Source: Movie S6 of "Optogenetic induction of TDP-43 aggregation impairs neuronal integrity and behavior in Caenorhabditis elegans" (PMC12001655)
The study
The authors express human TDP-43 in all neurons of C. elegans (rgef-1 promoter), fused to mCherry and to Cry2olig, a plant protein domain that clusters under blue light ("opto-hTDP-43"). They compare worms kept in the dark with worms under blue light, looking at neurons, movement and behaviour.

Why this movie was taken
It belongs to a test of mechanosensory function by gentle touch. The worm filmed is an opto-hTDP-43 worm exposed to 72 h of blue light starting from the L4 larval stage (to about day 3 of adulthood). Companion movies show opto-hTDP-43 worms kept in the dark (S5) and wild-type worms in the dark (S3) or after blue light (S4). Single view of a worm on a plate; no fluorescence marker is described for this movie. The touching tool, frame interval and scale are not stated in the main text, and no clock or scale bar is visible in the first and last frames.

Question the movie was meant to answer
Does the worm respond when it is gently touched, and if so, how?

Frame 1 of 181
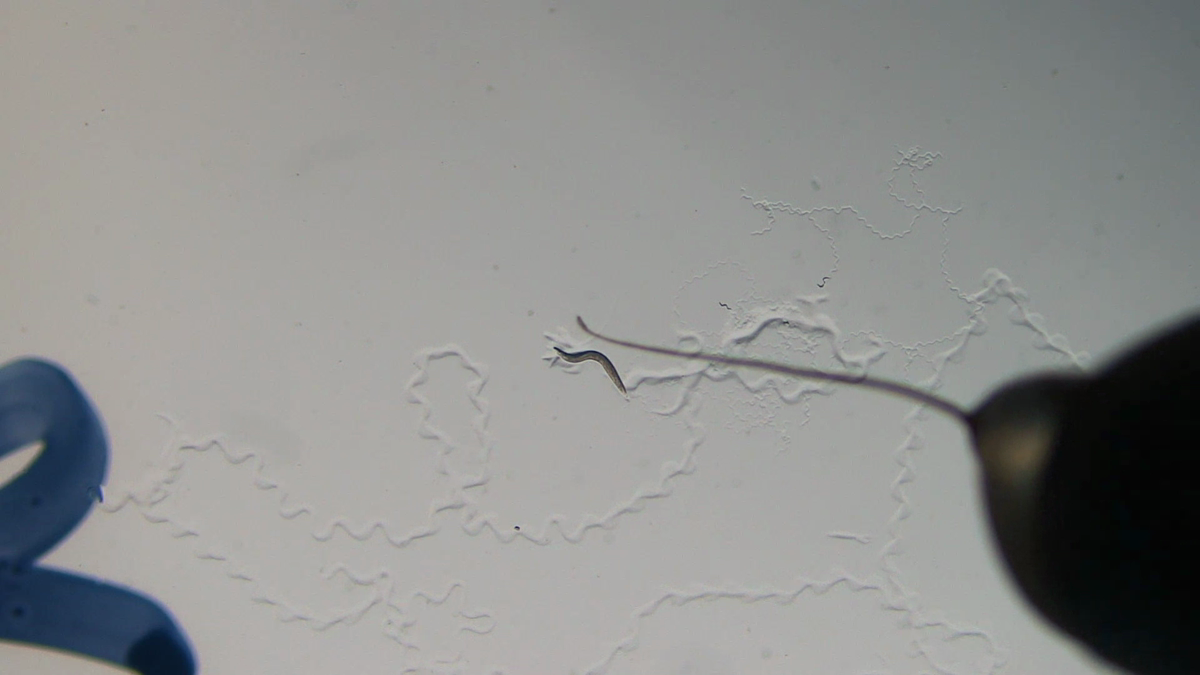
The system is an adult worm's gentle-touch circuit. In wild-type worms, six touch receptor neurons run fine processes beneath the cuticle, where MEC-4/MEC-10 channels open when the skin is indented. Touch near the head excites ALM and AVM, which drive backing through AVD and AVA and the A-type motor neurons. Touch near the tail excites PLM, which drives forward escape through PVC and AVB and the B-type motor neurons. Body-wall muscle then produces the bending wave. Here every neuron should carry opto-hTDP-43, clustered by 72 h of blue light, so a failed response could arise in sensory neurons, interneurons or motor neurons; touch alone cannot separate these.

The worm now lies in a shallow bend, with the fine hair-like probe close by but apparently not in contact, so this is probably the pre-touch baseline. One still cannot show whether it is paralysed or merely pausing. Broad sinusoidal grooves in the agar show that an adult-sized worm crawled here earlier, probably this one, though their age is unknown. Short, fairly straight scuffs fan around one body end. They could be sweeps of a head whose body stayed put, or marks left by earlier strokes of the hair, so they do not tell head from tail. Small larvae with finer tracks, probably progeny, share the plate.

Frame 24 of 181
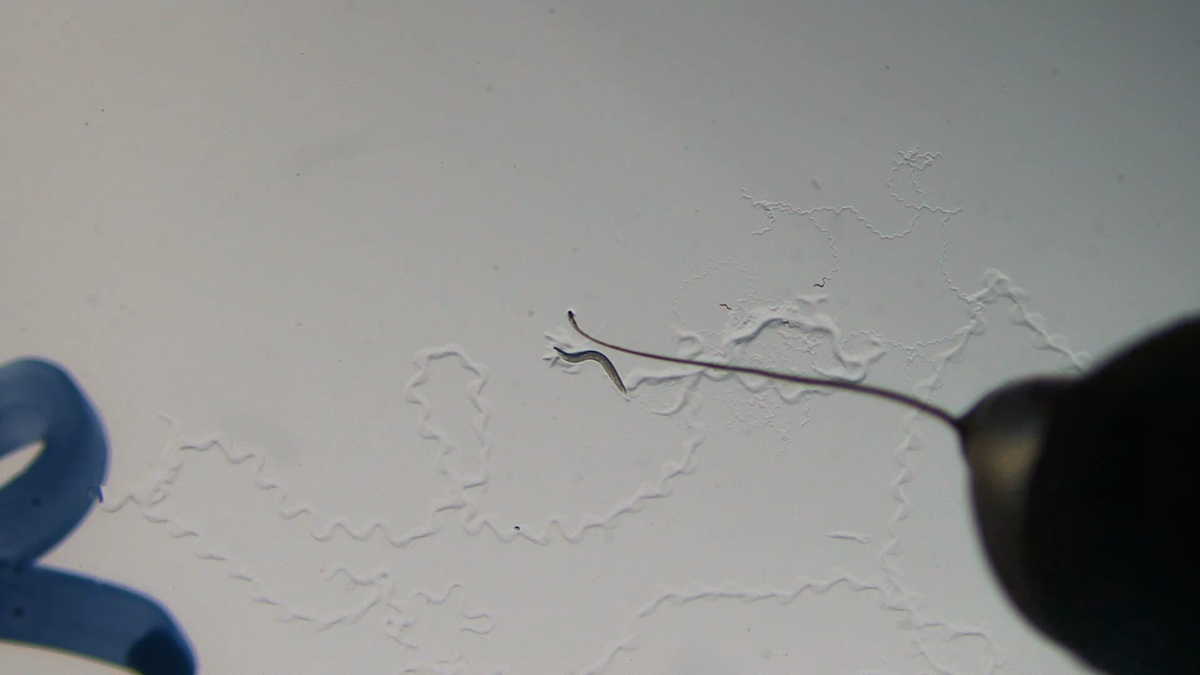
The worm's motor circuit produces no visible crawling over this interval. The animal keeps the same shallow bend in the same place, with no travelling wave and no clear head sweep. Locomotion without touch depends on command interneurons such as AVB and AVA driving the B- or A-type motor neurons, so that drive is either silent here or failing to reach muscle. A pause, weakened motor output and paralysis all remain possible, especially as the frame interval is unknown. A small larva nearby does change its body curve slightly, so the interval is long enough for some movement on this plate, though its genotype and neuronal state are unknown.

The touch receptor neurons have probably not been tested yet. The hair sharpens into focus as it is lowered, and its tip darkens, perhaps on meeting the agar, but it stays beside the worm without visibly indenting the cuticle. The stillness is therefore baseline behaviour, not evidence of lost touch sensation.

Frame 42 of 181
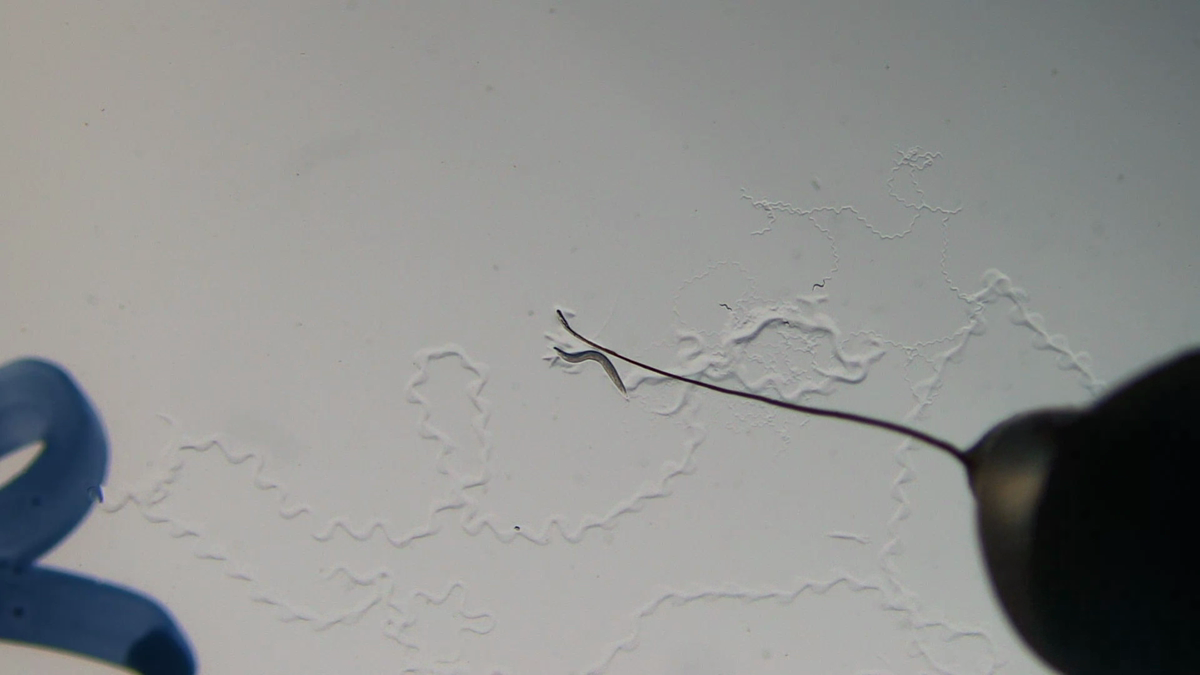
The worm's motor circuit still produces no crawling: the body keeps the same shallow bend in the same place, with no travelling wave, backing or head withdrawal. What changes is the stimulus. The hair is drawn sideways until its shaft lies against, or almost against, the middle of the body, and it is now sharply focused near the plane of the worm. The cuticle shows no clear dent and the body is not pushed, so it is uncertain whether the touch receptor channels have been loaded at all.

If this is first contact, it falls at an ambiguous site. In wild-type worms, the ALM processes cover the front half and the PLM processes the rear half, so touch near the middle can recruit opposing backing and forward circuits and is less reliable than touch nearer either end. The stillness therefore fits failed sensing or weak motor output, but also a stimulus that is too light or has not yet arrived.

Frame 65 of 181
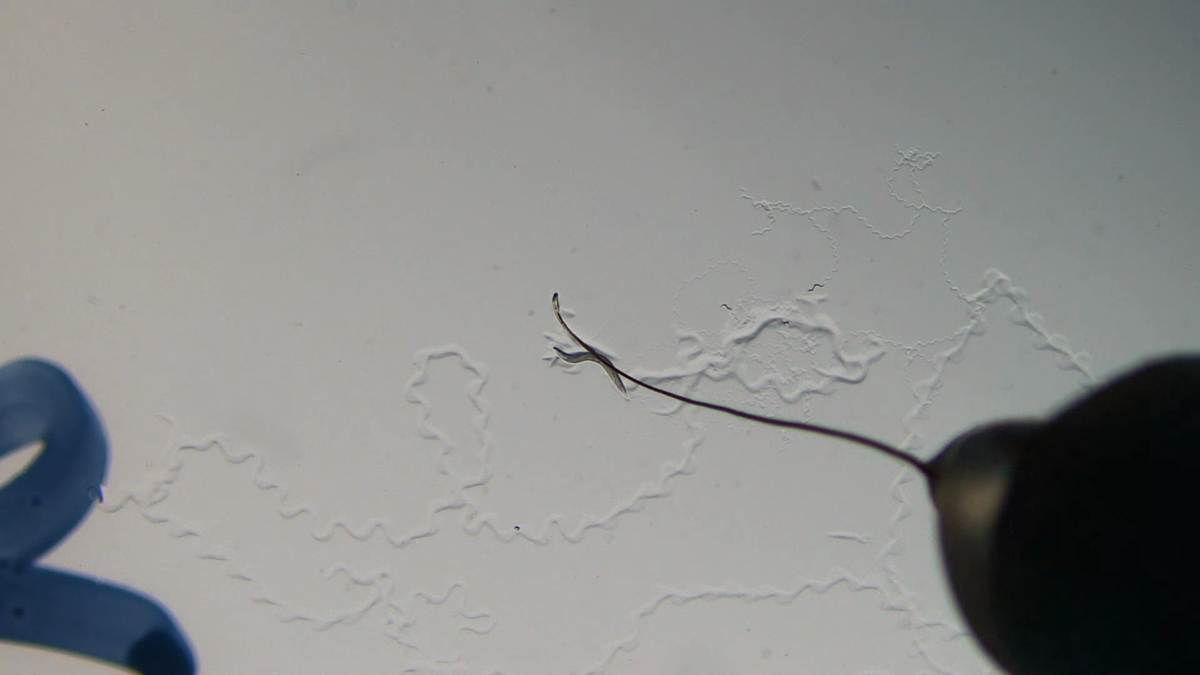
The worm gives no visible escape response although the hair now truly presses on its trunk. As the shaft arrives and slides over the middle of the body, the crest of the bend is pushed about 1-1.5% of a body length in the direction the hair is moving, while both body ends stay put. The agar also takes a fresh groove where the shaft has just lain, so the hair is down at the worm's level. The shift follows the hair and does not spread, which makes it passive pushing rather than a local flinch. There is no backing, forward run or bending wave.

Contact is therefore established, though the force is not. In wild-type touch neurons, MEC-4-dependent currents appear when a touch begins and again when it ends, adapt during steady pressure, and are smaller for slower indentation (PMC6692131), so this slow press may be a weak stimulus. At mid-body the forward and backward circuits may also oppose each other. Continued stillness strengthens the case for a failed response, but lost sensing, blocked interneuron signalling and weak motor output remain indistinguishable, since this worm has not crawled spontaneously either.

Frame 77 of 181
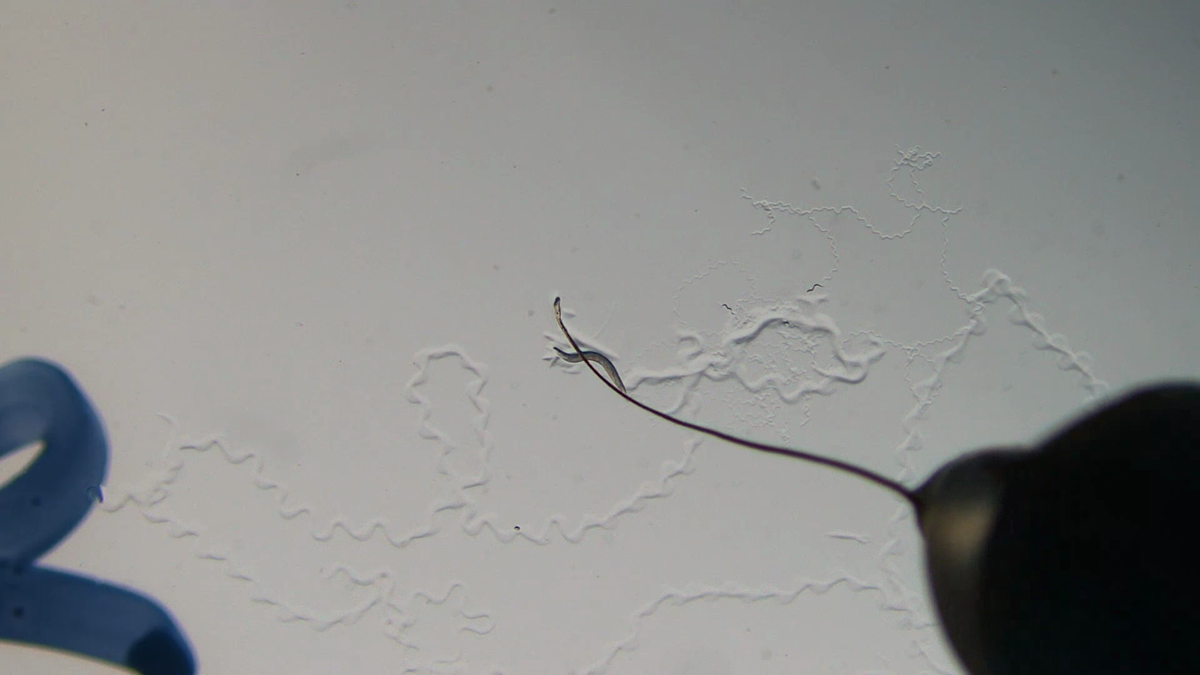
The worm still makes no escape movement, although the stimulus has now swept both halves of its body. The curved hair crosses the trunk at two points that move apart. One slides through the half nearest the grooves and runs off that end just before the interval closes; the other moves from near mid-body to about a third of the way from the scuffed end. Whichever end is the head, ALM and PLM territories should both have been stroked. A moving contact loads fresh stretches of cuticle and, in wild-type worms, would be more likely to reopen MEC-4 channels than a steady press. Yet neither end withdraws, and no wave travels along the body.

The trunk keeps the small sideways displacement the hair gave it and does not bend further; the arch looks fuller only because the shaft no longer hides it. The agar does not make the stroke trivial: in high-speed films of this assay, a hair that slides over a worm briefly leaves the agar and rests on the body alone, and hand-applied forces usually exceed what wild-type worms need to respond (PMC5438190). The case for failed touch-evoked behaviour is stronger, but lost sensing and failed motor output remain unseparated.

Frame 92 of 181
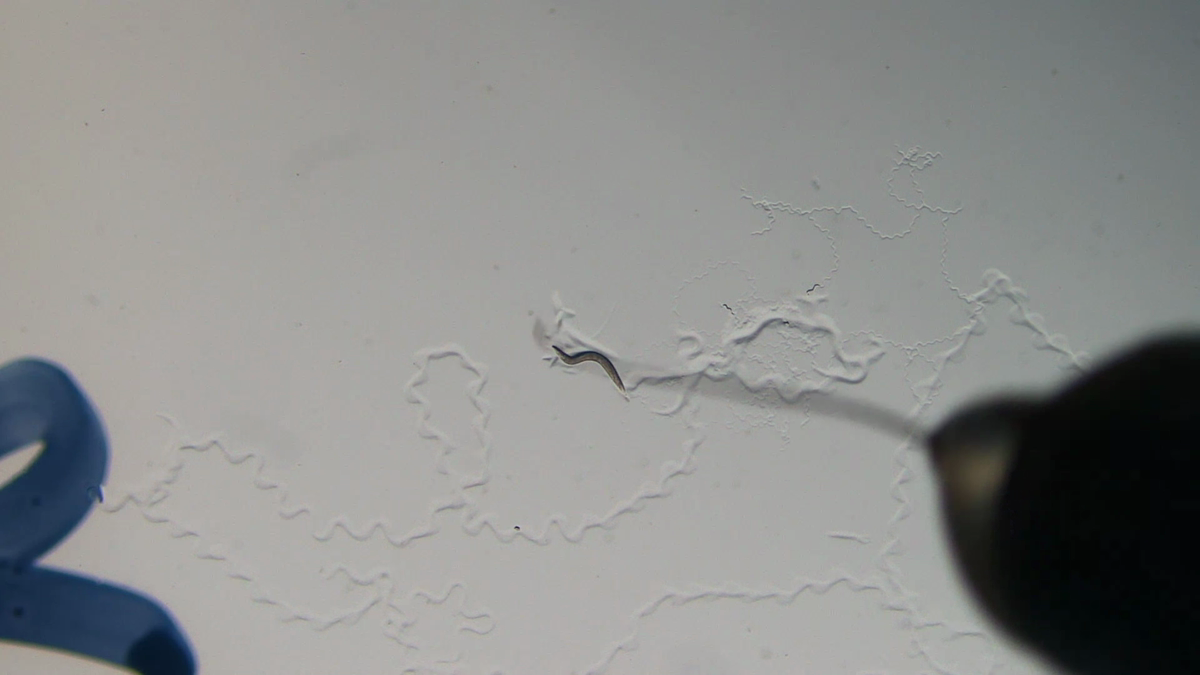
The worm is moved by the hair but does not move itself, so its escape circuit still produces no visible output. The shaft slides on to within about a fifth of a body length of the scuffed end. Over the last frames of contact it deepens the bend beneath it and drags the whole body: the scuffed end shifts outward and the groove end is drawn in after it by 2-3% of a body length. Both ends shift the same way along the body, which is sliding rather than shortening, and the shift stops when the hair lifts. That timing favours passive drag over a weak crawl.

The hair then lifts abruptly, its shaft blurring as it leaves the agar plane. The trunk springs back by under 1% of a body length, as an elastic body would, but the ends do not return. Lift-off is itself a stimulus: in wild-type worms, touch neurons adapt during steady pressure but respond again when the load is removed. No backing or run has begun, but lift-off is too recent to rule out a delayed response. Because the hair bent and dragged the body, a touch too light to load the skin now looks unlikely. Failed touch sensing, interneuron signalling or motor output would all still fit.

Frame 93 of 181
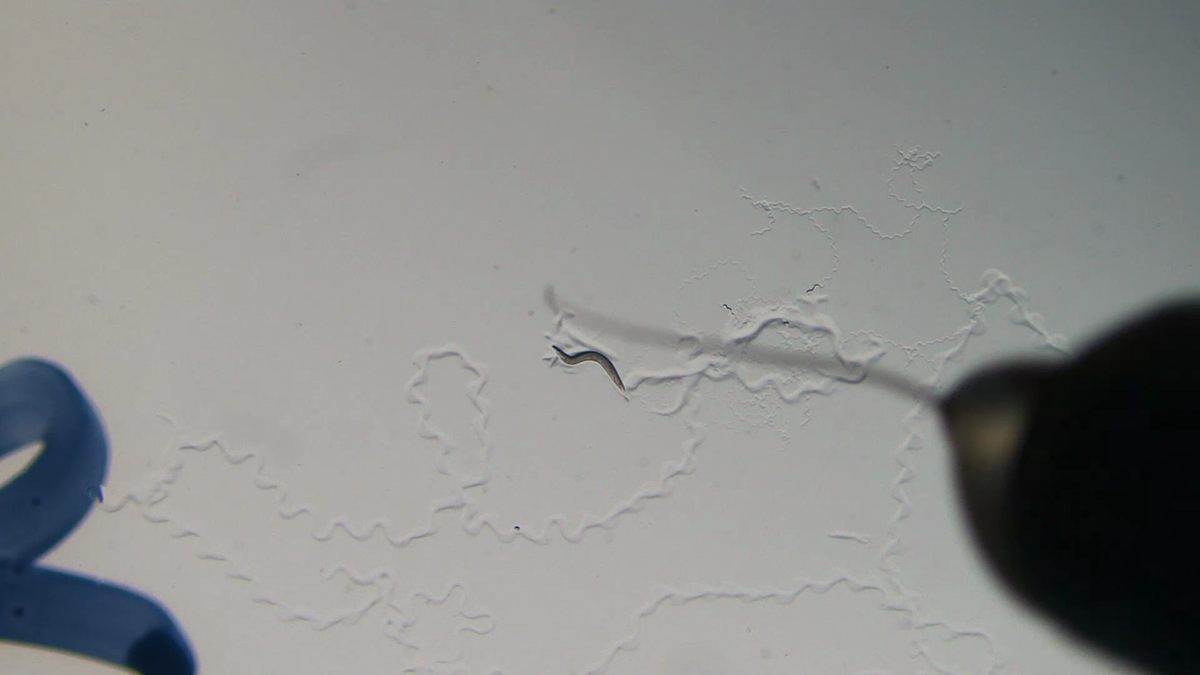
The worm's escape circuit still shows no output: both body ends and the shallow S-shaped bend stay where they were, with no head withdrawal and no travelling wave. Only the stimulus changes. The hair, now out of focus above the agar, has swung clear of the body, so the cuticle is fully unloaded.

The bend near the scuffed end is deeper than it was before the touch, because the hair pressed it in as it left. That it persists with nothing holding it says the body does not snap back at once; the grip of the water film, the body's own viscosity and perhaps resting muscle tone probably slow its recoil. A worm that was crawling would erase such a dent with its next bending wave.

This is a single-frame step, so the stillness adds little to the case for a failed touch response. In wild-type worms, a touch-off current must still pass through command interneurons and motor neurons before muscle bends the body. The next frames, with the worm unobstructed, will be the fairer test of a delayed response.

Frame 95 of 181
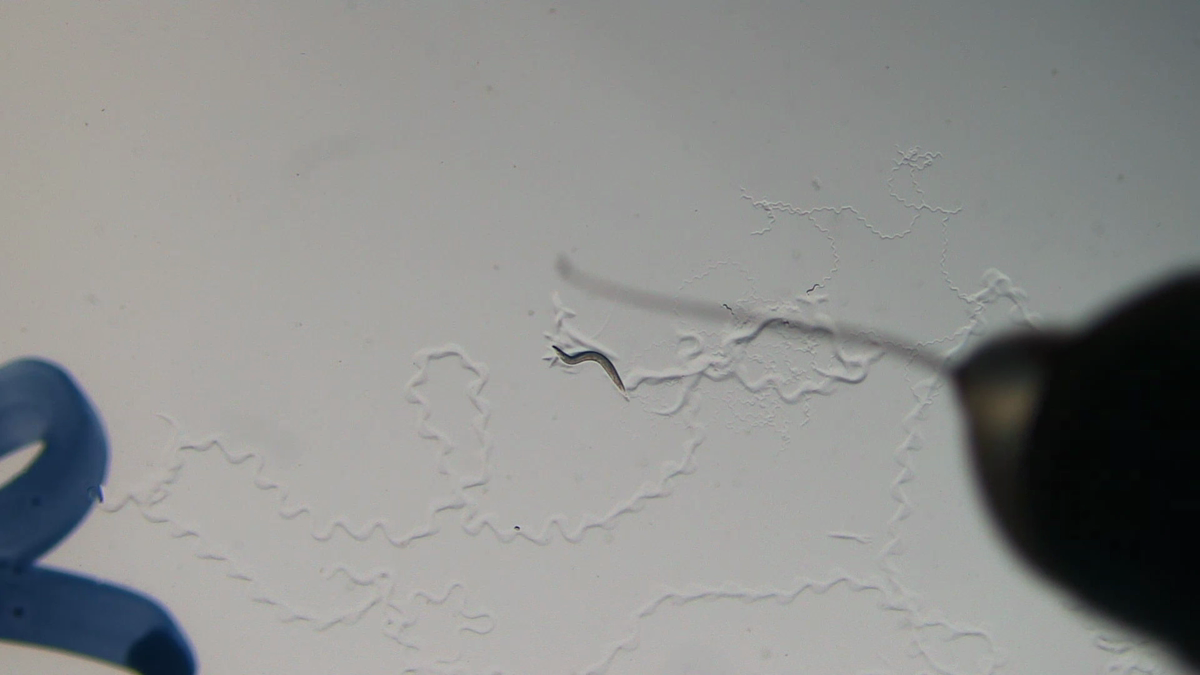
The worm's escape circuit remains without visible output after release. Both body ends and the shallow S-shaped bend hold their places while the hair withdraws further, so there is no backing, forward run or head sweep. Only two frames have passed and the frame interval is unknown, so a slow response cannot yet be excluded.

With the hair clear of the body, the surrounding agar offers a clue to the worm's orientation. A broad groove runs up to the end opposite the scuffs. If this worm made it while crawling forward, the scuffed end is probably the head, although backing into place would leave a similar trail. On that reading, the stroke ran off the tail through PLM territory and finished in the front fifth, over ALM and AVM processes; the last contact and the lift-off would then normally favour backing. The groove would also mean that its motor system could once propel it, but not that it still can.

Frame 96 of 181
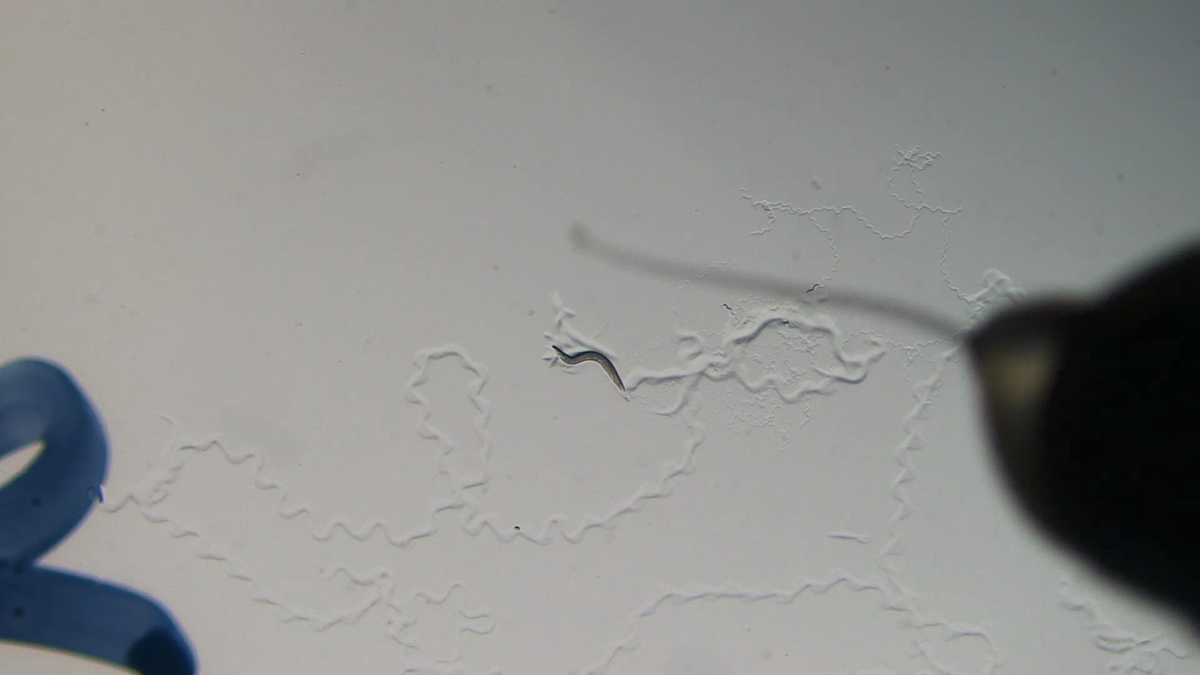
The worm's escape circuit still produces no visible output. Both body ends and the shallow S-shaped bend stay in place while the hair withdraws further, clear of the cuticle. Nothing is loading the touch receptor neurons now, so any movement from here would have to be a delayed response or spontaneous crawling. One more frame of stillness barely changes the odds between failed sensing, blocked interneuron signalling and weak motor output.

The grooves add a cautious hint about the motor system. Farther away, several adult-sized tracks are regular sinusoids, the trace of a bending wave passed cleanly along a body, whereas those near the worm are broader and more irregular. If this worm made both, its propulsion may have become less orderly before it stopped here. Repeated passes, local turning, softer agar or another adult could explain the difference equally well, and the order of the tracks is unknown.

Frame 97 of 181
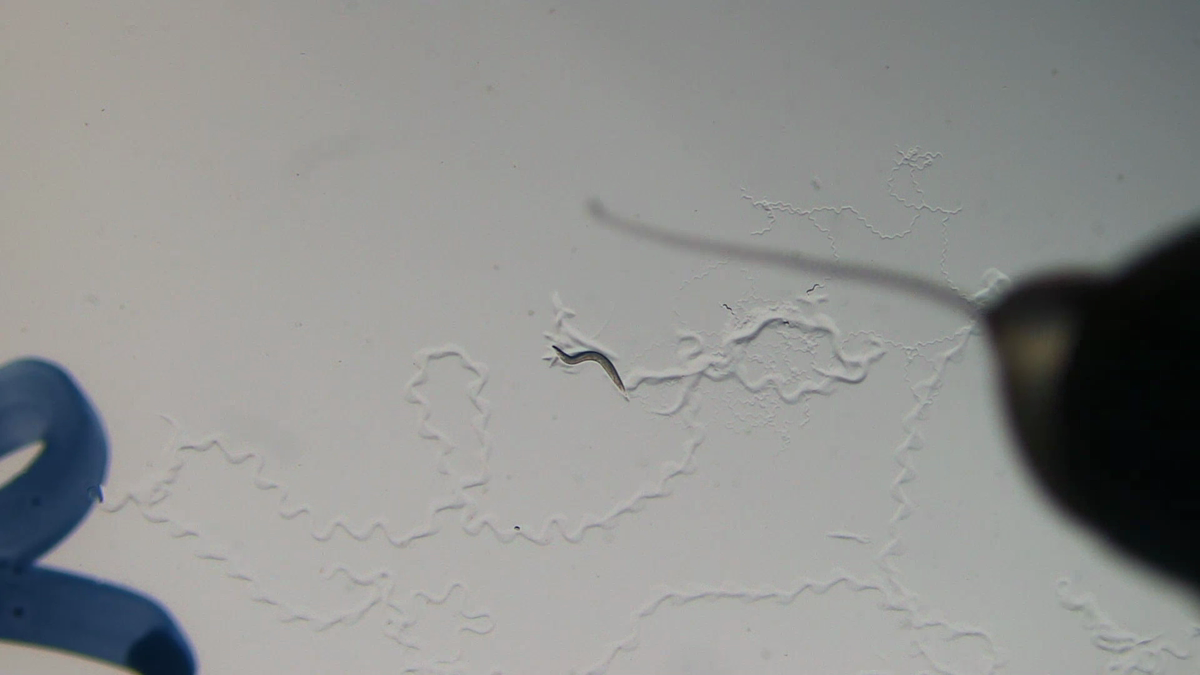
The worm's escape circuit shows no new output in this one-frame step: both body ends and the shallow S-shaped bend stay where they were, and no bending wave starts. Only the hair moves, withdrawing farther above the agar, so no new touch reaches the receptor neurons.

In wild-type worms, gentle touch usually triggers backing or forward movement within about a second. Without a known frame interval, I cannot say whether that window has closed since lift-off. The stillness therefore adds almost nothing to the case for a failed response, and it still cannot separate lost sensing from blocked interneuron signalling or weak motor output. Movement later without another touch would at least show that the motor system can still bend the body.

